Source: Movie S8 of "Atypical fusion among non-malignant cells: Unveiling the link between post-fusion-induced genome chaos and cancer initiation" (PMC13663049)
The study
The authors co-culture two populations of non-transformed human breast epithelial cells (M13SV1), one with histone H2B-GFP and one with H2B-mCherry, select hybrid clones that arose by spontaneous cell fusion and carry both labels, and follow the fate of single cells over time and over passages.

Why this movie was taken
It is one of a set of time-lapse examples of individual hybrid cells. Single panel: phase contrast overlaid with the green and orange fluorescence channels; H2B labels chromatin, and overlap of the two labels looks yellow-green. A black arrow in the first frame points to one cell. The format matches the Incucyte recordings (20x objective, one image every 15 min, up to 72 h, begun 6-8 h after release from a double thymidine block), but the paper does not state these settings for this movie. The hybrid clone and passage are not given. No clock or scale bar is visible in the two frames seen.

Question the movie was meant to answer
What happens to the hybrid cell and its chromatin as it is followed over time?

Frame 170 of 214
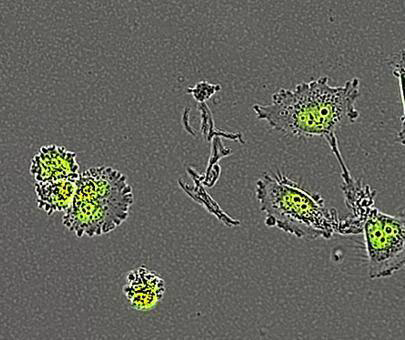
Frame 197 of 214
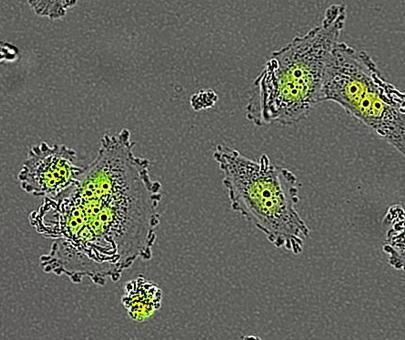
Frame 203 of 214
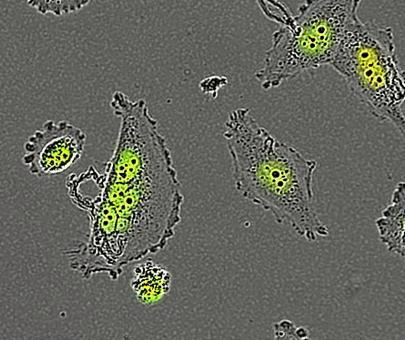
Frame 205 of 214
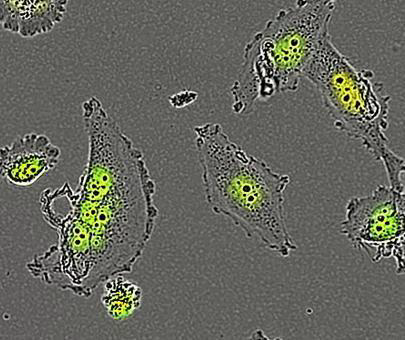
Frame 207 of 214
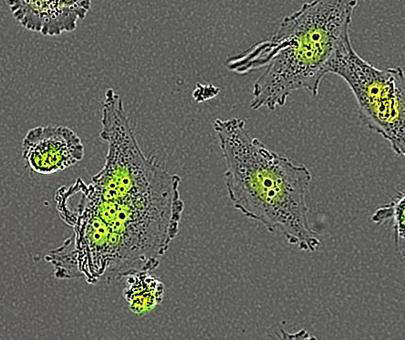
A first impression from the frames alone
In one three-way division, one furrow apparently regresses while another holds. Seen: at 166-170 two small H2B-containing bodies adjoin a larger one. The lower small body loses its boundary around 175-183, while the other keeps its outline, is joined by only a thin strand at 198-202 and is separate by 203. Both products are alive at 213. Inference: furrow fate was decided furrow by furrow, so a single mitosis may yield a multinucleate polyploid cell and a smaller, probably reduced-genome cell. If common, this would be a fast source of diversity in hybrid clones.

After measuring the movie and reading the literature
One division cut fails while another holds
In one filmed division, a giant fused breast cell tries to split into at least three parts, but only one cut lasts, leaving one small cell and one giant cell with several nuclei, an outcome already documented for cells with doubled genomes.

What could not be tested comes first. The movie has no membrane, midbody or spindle label, so it cannot show whether a cut reopened or closed and the sisters re-fused. Loss of the internal line was judged by eye.

The arrowed hybrid rounds at frame 19, does not divide, and becomes a spread cell with several nuclei (supplied frames). It rounds again by 156. From 164 it stretches in several directions and settles as a chain of three bodies: upper, lower and large. Colour-only images at 169-172 show four chromatin masses, two of them in the large body. 'Three-way' therefore fits the bodies; pole number is inferred.

In this one division (1 of 1) two boundaries had different fates. At 169 the lower body is round with a bright edge against the large body. That line is clear to 173, broken at 174-178 and gone by about 179-183; the merged cell later spreads as one outline. The upper body keeps its notch, pulls away around 196, trails a strand at 197-202 and is free at 203.

Some measurements do not help. The lower notch shrinks but never vanishes, overlaps the upper notch in depth, and solidity is flat. Overlap without merging is thus unlikely but not excluded. In MOESM16 a small cell that stays separate keeps a visible line against its giant neighbour.

The reader's reduced-genome inference is not shown. The small cell has 16% of H2B display colour at 197-213, but about 25% at 173-175, near an equal quarter of four. The overlay is saturated. 'Decided furrow by furrow' describes the outcome; independence of the cuts is untested.

The same sequence appears in 1 of 3 testable other movies (MOESM20), where the strands still hold at the end; MOESM16 shares only the end result. These are chosen examples and give no frequency.

The source paper counts multipolar division, refusion and failed cytokinesis, and caption S11 names a similar pair of daughters from a 'bipolar' division. The passages read do not describe this event in S8. Main Figure 3 could not be opened; Fig. S1 is only bar plots.

The phenomenon is published. In newly tetraploid cells, multipolar anaphases often give fewer daughters because several poles are enclosed in one cell (PMC7250578). Multinucleated RPE-1 cells dividing into three and ending as two are in PMC4891019, and a tubulin-labelled version in PMC3071733. What remains is one more example, in spontaneous fusion hybrids.

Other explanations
1. Both cuts closed and the sisters re-fused (about 25%). For: the lower body looks fully rounded at 169, and the authors report refusion. Against: bodies never visibly part. Phase contrast cannot tell this from regression.
2. The lower body lies over or under the large cell and never merges (about 10%). For: remaining notch. Against: no internal edge from about 179 and one outline after 194; in other7 a small cell that stays separate keeps a visible line against its giant neighbour for over 100 frames (judged by eye).
3. The lower body was only a lobe, never a forming daughter (about 4%). Against: it holds its own chromatin mass at 170-172.
4. Display or focus artefact (about 1%). Against: loss is gradual over about 10 frames while the upper boundary stays visible in the same images.

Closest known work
Nearest: PMC7250578 (opened, excerpts). Newly formed tetraploid RPE-1 p53-/- and DLD-1 cells: tripolar or tetrapolar anaphases often gave fewer daughters, with DNA of two or more poles enclosed in one bi- or trinucleate daughter; incomplete cytokinesis quantified. Same outcome; differs in cell type and in tetraploids made by drug, not fusion.
PMC4891019 (opened, excerpts): a multinucleated RPE-1 cell divides into three cells that fuse to give two daughters, which may finish or regress. Same sequence; fibre-treated cells.
PMC3071733 (opened, excerpts): tubulin-labelled HK2 cells, two of three daughters fuse, or four merge to two. Same; fibre-treated cancer cells.
PMC13325660 (opened, excerpts): tripolar mitosis with cytokinesis failure and polyploid or chromosomally variable progeny.
PMC6721694 (opened, excerpts): heat-induced multipolar divisions; less close.
PMC5432067 (opened, excerpts): re-fusion of tethered sisters in Hodgkin cells; supports rival 1.
Left as new: only one further example in spontaneous fusion hybrids.

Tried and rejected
Outline solidity did not tell merging from contact. Lower/large notch depth is noisy, never reaches zero and does not by itself show merging. H2B colour share was rejected as ploidy: the display is saturated, and the same cell reads about 25% at 173-175 but 16% at 197-213. A brightness profile along the internal line, with other7 as the control, was not run. Folders other2, other3 and other9 were present in the sandbox; only their file lists were read, since the five allowed movies were used.

